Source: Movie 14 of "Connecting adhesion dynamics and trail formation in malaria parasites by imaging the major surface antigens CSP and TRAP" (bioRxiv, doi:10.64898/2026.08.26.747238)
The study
The authors film Plasmodium berghei sporozoites, taken from mosquito salivary glands, gliding on glass. They use orbital ring TIRF microscopy, which excites only fluorophores close to the glass, to study how the parasite attaches to and detaches from the surface. TRAP is a membrane-spanning adhesin stored in secretory vesicles (micronemes); some experiments use TLCK, a protease inhibitor, to interfere with its cleavage.

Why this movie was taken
It is the untreated example (no TLCK) for an analysis of local TRAP signal alongside gliding speed. The sporozoites express TRAP tagged with GFP at its own locus. One panel: the GFP-TRAP TIRF signal (shown in magenta) merged with a grey transmitted-light image. White boxes 1, 2 and 3 are fixed positions chosen by the authors for intensity measurement. Frames are 1 s apart, with the clock running from 00:00 to 02:29 (min:s). Scale bar 5 µm.

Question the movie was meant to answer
How does the GFP-TRAP signal at fixed positions on the substrate change over time as a sporozoite glides, and how does this relate to its speed?

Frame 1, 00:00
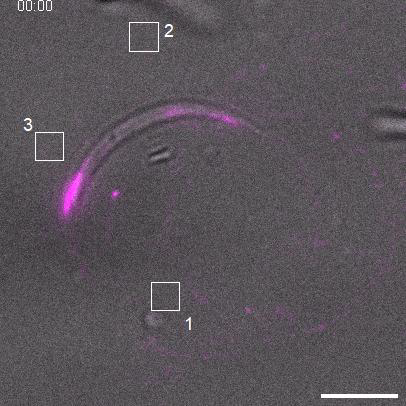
The crescent-shaped sporozoite is built for gliding without changing shape. From other work, micronemes release TRAP at its apical end, TRAP's extracellular domains bind the substrate, and its cytoplasmic tail couples to actin filaments that myosin beneath the membrane drives rearward, pushing the cell forward. Rhomboid-type cleavage then helps free the adhesin, so adhesions must turn over as the parasite advances. With cleavage uninhibited here, the experiment asks how GFP-TRAP rises and falls at fixed spots on the glass, and whether that tracks speed.

At this moment the sporozoite holds most of its glass-proximal TRAP at one end, with weaker patches toward the other, tapered end and little along the stretch between. This suggests a few discrete contacts rather than uniform attachment, although TIRF brightness combines TRAP abundance with closeness to the glass, and vesicle-stored TRAP near the membrane could contribute. The strongly labelled end is probably apical, but a single frame cannot establish direction or motion.

Faint puncta and arcs of GFP-TRAP lie on the glass away from the cell, probably shed during earlier circular gliding by this or another parasite. The sporozoite occupies none of the three boxes, so they start near background.

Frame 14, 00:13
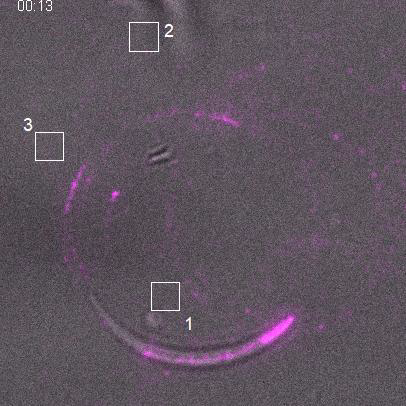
The sporozoite is gliding forward with its TRAP-rich end leading, so that end can now be called apical. It travels about 22 µm along a circular path in 13 s, averaging roughly 1.7 µm/s. It starts near 1.9 µm/s, slows to about 1.2–1.5 µm/s between 00:06 and 00:11, then speeds up again.

TRAP behaves as two populations. One travels with the cell: the apical patch, presumably fed by micronemes, and a small spot that stays about 10.5 µm behind the apex, some two-thirds of the way back. The spot's constant distance suggests that it is fixed to the cell, perhaps as TRAP held in vesicles near the membrane. The other population stays on the glass: a patch formed where the apex sat at 00:00 holds its position while the body slides over it, and remains as a dimmer streak after the rear departs. This fits adhesins that are immobile on the substrate while actomyosin moves the cell past them, then are released, probably by cleavage or by membrane tearing off. A shed spot nearby keeps its brightness, so bleaching explains little of the dimming.

The slow phase begins as the rear crosses that patch, so delayed detachment may add drag, but it outlasts the crossing. The boxes remain uncrossed.

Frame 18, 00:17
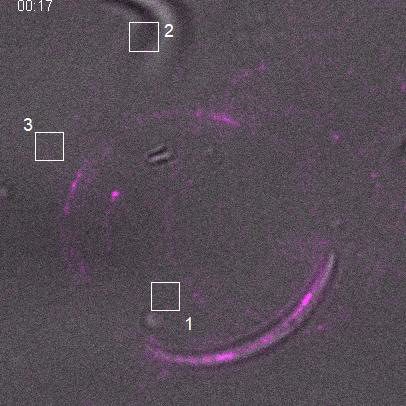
The sporozoite keeps gliding at a somewhat lower pace, roughly 1.2 µm/s, about 70% of its earlier average, and slowest between 00:14 and 00:16. Its apical TRAP patch travels with the tip until about 00:15, then stops on the glass while the tip pushes on, so by 00:17 the front is nearly TRAP-free and the patch lies beneath the anterior body, smaller and dimmer. The two populations noted earlier may therefore be successive stages at the apex: carried TRAP becomes substrate-anchored. The dark tip could have lifted out of the TIRF field or not yet secreted more TRAP.

A second patch stays fixed under the mid-body as the cell slides over it. It brightens by 00:17 because the posterior spot, still about 10.5 µm behind the apex, has been carried onto it. The two signals add up where they overlap, so this brightening does not show that more TRAP has joined the adhesion. The rear has not yet reached either anchor, so rear drag on them does not explain the slower pace.

A second parasite-like body reaches box 2 without detectable TRAP signal, so it is probably above the glass.

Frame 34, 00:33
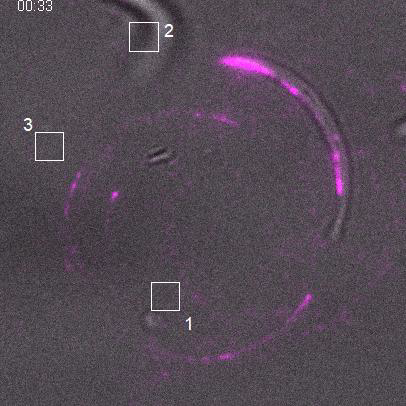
The sporozoite slows while its rear stays held at an old TRAP adhesion, then surges once it lets go. Its tip advances quickly to 00:20 and falls to roughly a third of that pace by 00:28–00:30. Through those last seconds the rear sits on the patch laid down by the apex around 00:15. By 00:33 the rear is well past it, a TRAP streak remains on the glass, and the tip has regained its earlier speed. This strengthens the idea that delayed rear release adds drag, although lower motor output could also contribute.

New adhesions form in front. The nearly TRAP-free apex becomes bright by 00:22, probably through secretion, closer contact with the glass, or both. By 00:25 part of that patch is anchored, and it stays put as the body slides over it. The rest advances with the apex, leaving another small spot by 00:33. The apex was dim during the fast phase at 00:20 but bright during both the slowdown and the surge, so its TRAP signal alone does not set speed. The gliding cell has still crossed no box.

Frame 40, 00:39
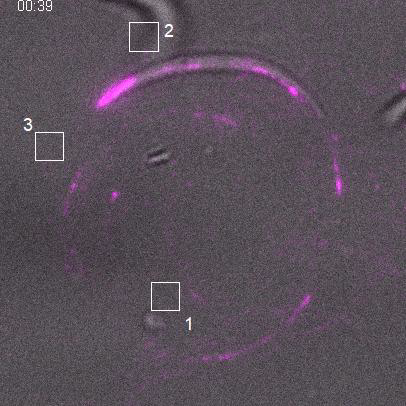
The sporozoite stalls briefly and then surges, and the stall again coincides with its rear reaching an old TRAP adhesion. The tip slows most between 00:35 and 00:36, when the rear sits on the patch beneath it. By 00:37 the rear has pulled well clear, and over the next two seconds the tip moves nearly three times faster. The patch stays on the glass as a thinner, dimmer streak, brightest at its trailing end, which suggests that part of the TRAP is released or lost and part is left behind. This second stall-and-release supports rear drag, though a dip in motor force could still contribute.

The apex stays strongly TRAP-positive through both slow and fast phases, further weakening a simple link between apical signal and speed. It also keeps seeding adhesions: the spot left by 00:33 has not moved and now lies beneath the posterior body, while weaker patches ahead of it mark where the apex passed. The cell passes just beside box 2 and heads toward box 3 but has entered neither.

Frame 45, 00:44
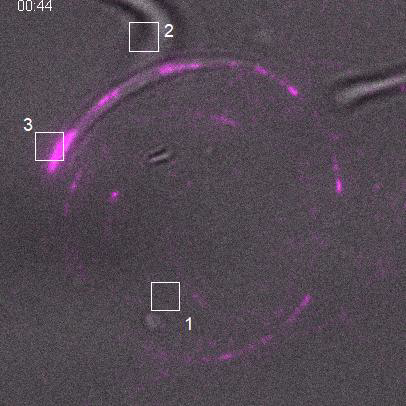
The sporozoite now carries its apical TRAP into box 3, so the first rise there marks arrival of the apex, not yet a stable adhesion. The apex reaches the box edge at 00:43 and overlaps it by 00:44, during the fastest step of the interval.

The apex is also laying down another adhesion. From about 00:40 the back of its patch stays almost fixed while the tip advances, so the patch lengthens, thins and has nearly separated in two by 00:44. TRAP there has probably engaged the glass, while secretion may replenish the tip.

The tip is slowest between 00:40 and 00:41, as the rear nears the spot seeded by 00:33, and speeds up roughly threefold by 00:43–00:44. That spot stays behind, bright. However, the rear passes a weaker patch during the surge, so adhesions probably differ in drag.

The posterior TRAP spot still rides about 10.5 µm behind the apex. It passes over a weak fixed patch at 00:43, which brightens for that second and falls again as the spot moves on.

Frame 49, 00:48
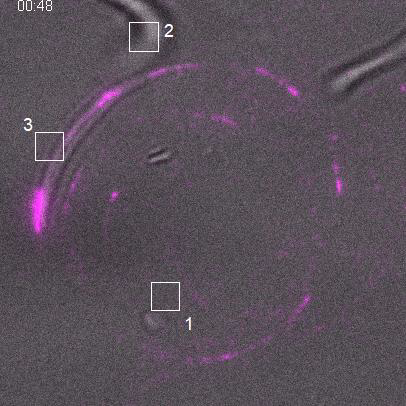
The sporozoite carries its apical TRAP straight through box 3 without leaving a detectable adhesion, so the box's rise and fall reports a passing apex. Its bright patch fills part of the box at 00:44–00:45 and has almost left by 00:46. By 00:48 the nearly TRAP-free anterior body skirts the box. Front and back of the patch advance together, unlike the stretching seen before 00:44, so little apical TRAP appears to be engaging the glass here.

Further back, the posterior TRAP spot moves with the body until it lies over a stationary adhesion, and by 00:48 the two look like one brighter patch. The spot has kept its distance of about 10.5 µm from the apex throughout, so it is being carried across the adhesion. Nothing here shows mobile TRAP gathering at it.

The tip slows by roughly a third between 00:45 and 00:47 while the rear draws up to another fixed patch, then partly recovers as that patch is left as a dim streak. That fits rear drag, but the change is modest.

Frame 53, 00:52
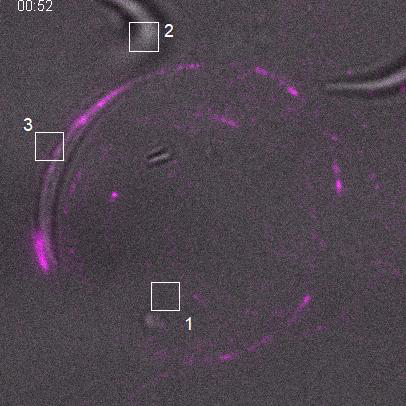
The sporozoite is pulling its posterior body over the fixed TRAP adhesion, and the cell-borne spot emerges ahead of it. The apparent merged patch resolves into two: by 00:52 one part is still stationary on the glass and the other lies well in front of it, about 10.5 µm behind the apex as before. The spot has therefore moved at the cell's own pace all along, and its overlap with the adhesion made the patch's front edge seem held until 00:50. This separation gives no sign that bound adhesins have let go. The weaker patch behind also dims as the rear leaves it.

The tip now glides slowly, at about 0.6–0.7 µm/s from 00:49, compared with roughly 1 µm/s just before. The rear is approaching the adhesion but has not reached it, so rear drag is possible, although weaker front grip or lower motor output would also fit.

The apical patch moves with the tip and dims, leaving no clear adhesion. Box 3 stays low as the TRAP-poor mid-body skirts it, with the posterior spot now approaching.

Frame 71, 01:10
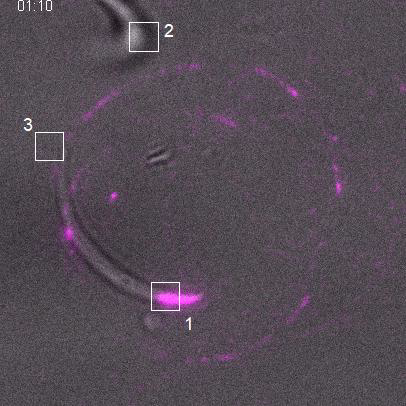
The sporozoite loses its apical contact with the glass, swings its body inward, then reattaches on a tighter course. Its apical TRAP patch is faint by 00:55 and gone by 00:58, and the body shows little TRAP until after 01:04. The stronger transmitted-light contrast suggests that the front lifted out of the TIRF field, rather than simply losing TRAP. Between 00:58 and 00:59 the free front flicks inward by about 4 µm, recoils by about 2 µm a second later, then creeps forward again. This is pivoting and flexing of a poorly attached front, not gliding.

The apex enters box 1 at 01:03 with almost no TRAP signal and pauses there. A point of TRAP appears at the tip at 01:05. By 01:10 it has become a bright patch that has lengthened forward while its back edge has barely moved. This suggests a new adhesion forming, probably through renewed close contact plus secretion. The tip regains speed as it strengthens.

The posterior TRAP spot also reappears by 01:07 and moves with the body, so its signal was probably lost by lifting and regained by contact. Box 3 rises briefly at its edge at 00:55–00:57 as that spot passes, then falls again; the old adhesion behind remains as a dim streak.

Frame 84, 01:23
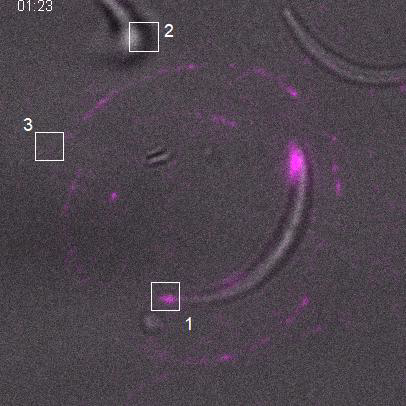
The sporozoite again loses its front attachment while its rear stays tethered at box 1, so it stalls, pivots and then reattaches. By 01:11 the apical patch has split: one part advances with the fast tip, and a small spot stays fixed in box 1, confirming the adhesion suspected at 01:10. The box rises again at 01:14 as the cell-borne posterior spot is carried onto that adhesion. By 01:16 the spot extends ahead of the box while the fixed one dims back to its former level. The second peak therefore reports TRAP passing over the adhesion, with no sign that it was captured there.

Meanwhile apical TRAP fades, and by 01:19 it is almost undetectable. The body straightens and its transmitted-light contrast strengthens, which again suggests lifting from the glass. Between 01:19 and 01:21 the tip swings outward without advancing while the rear remains at box 1. This stall therefore probably combines lost front traction with rear tethering, and rear drag alone need not explain it.

A point of TRAP appears at the apex at 01:21. By 01:23 it has grown into a broad patch and the body has curved again, suggesting renewed contact, perhaps with secretion, though gliding has barely resumed.

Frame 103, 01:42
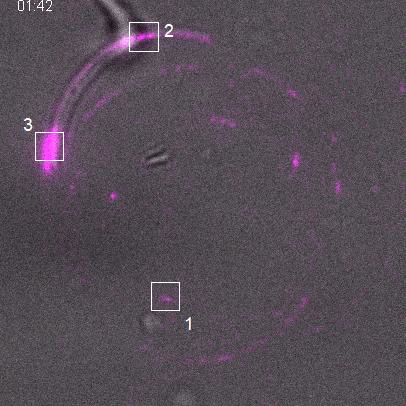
The sporozoite breaks free of its tether at box 1 and glides on a fresh apical adhesion. Between 01:24 and 01:25 the rear springs clear of box 1, leaving a dimming TRAP remnant there, and its strong transmitted-light contrast suggests that it comes off raised above the glass. By 01:25 part of the 01:23 apical patch is fixed to the glass while the rest travels with the tip. The renewed front grip therefore probably supplied the traction needed for release.

The tip is fastest from 01:26 to 01:29, then drops to less than half that pace by 01:32 as the rear nears and reaches this anchor. It recovers to almost 1.9 µm/s by 01:34–01:35, as the rear clears the anchor and its TRAP dims. It slows again toward 01:42 as the rear nears another fixed patch. This supports rear drag, although the apex also met the other parasite's body around 01:32, which could have impeded it.

Box 2 gains TRAP when the apex enters at 01:31, peaks at 01:33 and keeps a bright patch under the body after the apex leaves, indicating an adhesion. It rises slightly again at 01:39–01:41 as the posterior spot passes over. Box 3 lights up from 01:39 with the apex itself, so anchoring there is unproven. The apex is intensely TRAP-positive while gliding slows, again uncoupling its signal from speed.

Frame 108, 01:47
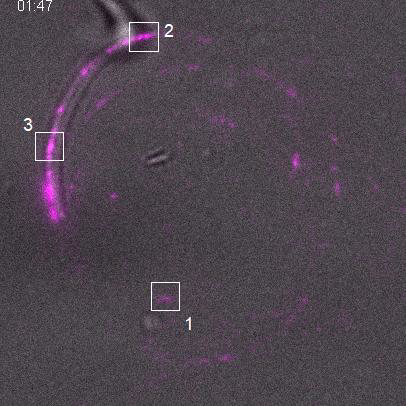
The sporozoite keeps gliding at a modest, fairly even pace while its apical TRAP divides between the glass and the cell. At 01:42 one broad patch fills box 3. Its back edge then stays almost still as the tip advances, so the patch stretches and narrows, and by 01:46–01:47 a thin streak in box 3 is nearly separate from the bright apex. This settles the earlier doubt: on this pass TRAP does anchor in box 3, unlike the first. The box falls as the apex leaves but stays above background, so its signal has a mobile and a fixed component.

Box 2 keeps its fixed adhesion under the posterior body, while a neighbouring TRAP spot pulls away from it and moves forward about as fast as the tip, so it is probably cell-borne. The streak behind box 2 dims, probably as the rear departs.

The even pace during this splitting suggests that forming an adhesion does not itself brake gliding. The rear is now probably approaching the box 2 adhesion.

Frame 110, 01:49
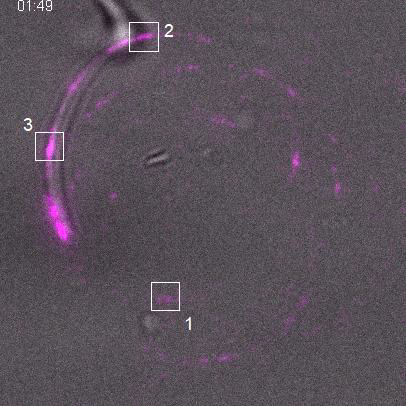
The sporozoite completes the split of its apical TRAP: one part stays anchored in box 3 while the rest travels with the apex. By 01:49 the connecting streak has cleared, leaving a TRAP-poor stretch of body between them. The front and back of the apical patch advance together, so little more TRAP appears to be anchoring just behind the tip. Its bright extreme tip may reflect fresh secretion or closer contact.

The box 3 adhesion holds its place and looks more compact, while the box's overall signal barely changes. Small TRAP spots about 6–7 µm behind the apex, just behind the adhesion at 01:47, are carried onto it and are no longer separate. Because they have kept their distance from the apex, they are probably cell-borne and only overlapping the adhesion. The main posterior spot also keeps pace with the tip, still about 10.5 µm behind it.

The box 2 patch remains fixed and has dimmed clearly, as expected if the rear is leaving it. The tip does not surge when it dims, so this adhesion seems to have added little drag.

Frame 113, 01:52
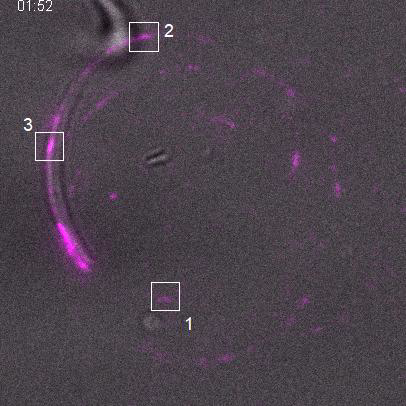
The sporozoite drives its apical TRAP onward with the tip and carries further TRAP along its body, while the anchors in boxes 2 and 3 stay put. The back of the apical patch advances nearly as far as the tip over the three seconds, so no clear new adhesion is left on the glass.

Box 3 shows that a stationary patch can hide moving TRAP. At 01:50 a spot emerges ahead of the anchor, moves forward at the tip's pace about 6 µm behind it, and fades by 01:52. The box dims as it leaves, so part of the earlier brightness was TRAP passing over the anchor with the cell. The main posterior spot also keeps pace with the tip and is now reaching the box, so another rise may follow.

Box 2's patch thins and dims in place, probably as the rear leaves it. The tip slows slightly between 01:50 and 01:51, then recovers, too small a dip to assign to rear drag.

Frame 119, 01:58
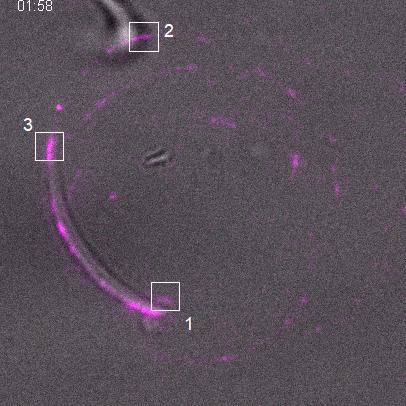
The sporozoite anchors the back of its apical TRAP patch, then gradually loses about a third of its tip speed as its rear closes on the box 3 adhesion. By 01:53 the apical patch has split: one spot stays fixed while the body slides over it, and the rest advances with the tip. So the back of the patch that seemed mobile at 01:52 was about to anchor. The tip is fastest during the split, which again suggests that forming an adhesion does not brake gliding; the later slowing fits rear drag, though motor output could also be falling.

Box 3 brightens at 01:53–01:54 as the posterior spot arrives. By 01:56 a fainter spot has emerged ahead of it and moves on at about the tip's pace, supporting pass-through over a fixed core.

A compact TRAP spot left on the glass as the rear withdraws suggests shedding at the trailing end. Box 1's old remnant persists as the apex clips the box edge, so any rise there is mainly arrival.

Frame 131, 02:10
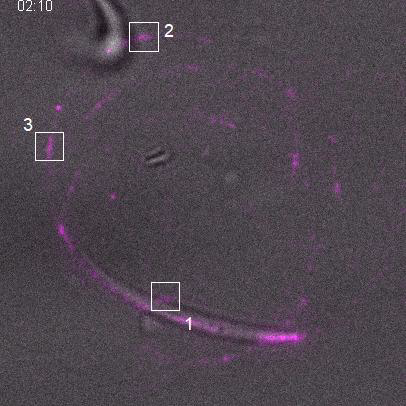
The sporozoite glides slowly between two adhesions and surges when its rear comes off the second one. The rear leaves box 3 at about 02:00, when the box falls to a dim streak, but the tip does not speed up. It slows further, to about 0.4–0.5 µm/s between 02:02 and 02:06, while the adhesion anchored by 01:53 stays bright under the posterior body and the rear draws up to it. Between 02:07 and 02:08 that adhesion loses about a third of its TRAP signal as the rear reaches it, and in the same second the tip jumps to about 1.8 µm/s. By 02:10 the rear has passed it. This one therefore looks more like the brake than box 3, although a change in motor output could also contribute. Other work finds the strongest traction at the rear, with drops in force followed by bursts of speed (PMC12884444).

Apical TRAP is brightest during the slow phase. By 02:08 the tip has advanced and dimmed, leaving a fainter streak that is still in place at 02:10, probably an adhesion. The apex then brightens again, through secretion, closer contact or both, so apical signal again fails to predict speed.

The cell-borne posterior spot emerges ahead of the 01:53 anchor by 02:04, still about 10.5–11 µm behind the tip. Box 1's faint remnant barely changes as the body passes alongside, and box 2's patch persists without the cell.

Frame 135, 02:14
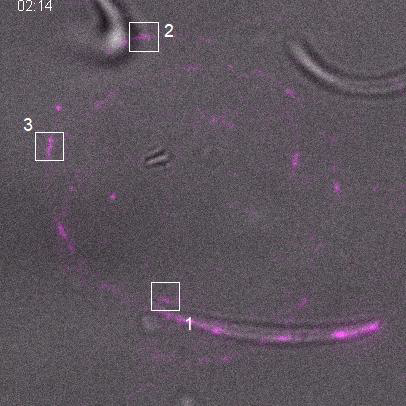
The sporozoite anchors part of its apical TRAP again as it glides on a straighter course. From 02:11 to 02:12 the back of the apical patch stays almost still as the tip advances. By 02:13 a small spot has separated, and it holds its position as the body slides over it while the main patch travels on with the apex.

The tip drops to under half its pace between 02:11 and 02:12, then recovers most of it. The rear is then still about 5 µm short of the adhesion left at 02:08, so drag from that adhesion cannot explain the dip. It coincides with the new anchoring at the front, which could have contributed here, unlike at 01:53.

The 02:08 streak stays in place and brightens at 02:12 because the cell-borne spot, 10.5 µm behind the apex, passes over it. From 02:13 that spot moves ahead at about the tip's pace and a dimmer streak remains. The streak's persistence, more than its brightening, supports its reading as an adhesion.

All three boxes keep fixed remnants with little change. Another sporozoite enters with almost no TRAP signal, probably above the glass.

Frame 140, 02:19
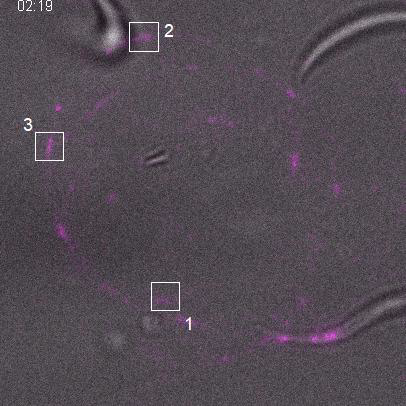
The sporozoite loses close contact along its front while its rear stays near the glass, so its body now bends instead of keeping its usual arc. The apical TRAP patch advances out of view after 02:15, leaving a faint remnant where its back edge sat. By 02:17–02:19 the front stands out strongly in transmitted light with almost no TRAP signal, which suggests lifting out of the TIRF field, as in the earlier detachments. By 02:19 the body curves away just ahead of a bright posterior TRAP patch, probably because that region remains attached.

That posterior patch reaches the spot anchored by 02:13, briefly merges into one brighter patch at 02:17, then emerges ahead of it. The anchored spot holds its position, which is clear evidence for mobile TRAP passing over a fixed core.

The patch keeps moving without an obvious stall as the rear nears the anchor, although the tip's own speed can no longer be followed. The boxes keep faint remnants, and the other sporozoite reorients without detectable TRAP.

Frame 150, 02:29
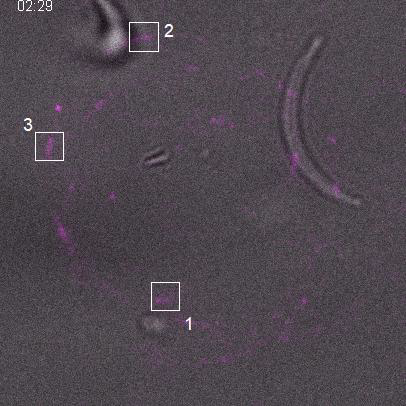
The first sporozoite loses its last hold on the glass and leaves the field. Its bright posterior TRAP patch has faded by 02:21 while the rear tip still sits on the 02:13 anchor. By 02:22 the rear is free and nearly TRAP-free, leaving a dim spot behind. Fading from front to rear suggests the body peels out of the TIRF field with the old adhesion as its final tether. Cleavage may help free it, but the movie cannot separate that from lifting.

The other sporozoite stays nearly put until 02:22, then advances along its own curvature, fastest between about 02:24 and 02:26. Its transmitted-light contrast softens, so it may have come closer to the glass, qualifying the earlier "above the glass" reading. It shows almost no TRAP of its own: the spots beneath it were already there and do not move. Low TRAP or loose contact could explain this.

All three boxes keep faint, stationary remnants, so some TRAP outlasts the cell's departure.

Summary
The sporozoite glides by bringing TRAP to its apical end, anchoring some of it on the glass, sliding over those anchors and freeing its rear from them. In other work, actomyosin supplies the force and rhomboid-type cleavage helps release (PMC3406075); neither is visible here. The cell circled counter-clockwise with its TRAP-rich apex leading, at roughly 1.7 µm/s over the first 13 s. Apical patches repeatedly split into an anchored part and a part that travelled on (00:40–00:44, 01:42–01:49, 01:53, 02:13). A further TRAP spot rode about 10.5 µm behind the apex wherever it could be followed, passing over the anchors. The cell slowed as its rear reached several anchors and sped up after leaving them (00:28–00:33, 00:35–00:39, 02:02–02:08), with dim TRAP streaks left behind. The front lost its TIRF signal and probably lifted at 00:55–01:04, flicking inward and recoiling before it reattached on a tighter course. It probably lifted again by 01:19, while the rear stayed at box 1, and regained a bright apical patch by 01:23; the rear sprang free by 01:25. A final front-to-rear detachment ran from 02:17 to 02:22. Faint remnants marked the path at 02:29.

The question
Partly answered. TRAP at a fixed position rises as the apex arrives, then either falls with it (box 3, 00:44–00:48) or settles at a lower plateau while the body slides over an anchored core (box 1, from 01:11; box 2, from 01:34; box 3, from 01:46). In boxes 2 and 3 the plateau is about two-fifths of the peak and falls by roughly half as the rear leaves (box 2, 01:48–01:51; box 3, about 02:00), leaving a slowly fading remnant. The cell-borne posterior spot adds a brief second rise as it crosses (box 1, 01:14; box 3, 01:53–01:54). Speed does not follow apical signal, which was bright in both slow and fast phases. Speed more often dips as the rear reaches an anchor and recovers as that anchor's TRAP drops (00:31, 02:08), with exceptions. One cell, TIRF's sensitivity to height, some bleaching and no inhibitor comparison here leave cause, and cleavage, unresolved.

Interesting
1. The posterior TRAP spot keeps a constant distance from the apex on every lap where it can be followed. It brightens each anchor as it crosses and emerges ahead (00:17, 00:48–00:52, 01:53–01:56, 02:12–02:13). It is therefore probably tied to the cell, perhaps as vesicle-stored TRAP close to the membrane, and not adhesin that joins or leaves the contacts. I am confident of the constant distance, less so of the compartment. A surface-only label or a pH-sensitive tag on TRAP could tell stored from exposed protein.

2. Anchors differ in drag. The tip surged when the rear came off the 00:15 anchor (00:31) and the 01:53 anchor (02:08), but not when it left box 2 (01:48) or box 3 (02:00), although those adhesions were of similar brightness. TRAP amount near the glass may not report how strongly an adhesion is still coupled to the cell; front traction or a second anchor under the body would also explain it. Confidence is moderate for the timing and low for the cause. Traction-force imaging with differently tagged TRAP ends, or cleavage-site mutants, could distinguish these.

3. A second sporozoite advances from 02:22 with almost no TRAP signal of its own, reaching about 2 µm/s. It may need little TRAP near the glass, use other adhesins, express little GFP-TRAP or simply be loosely held. The movement is clear, the cause uncertain. Interference-reflection imaging with total GFP measurement in many gliders would help.

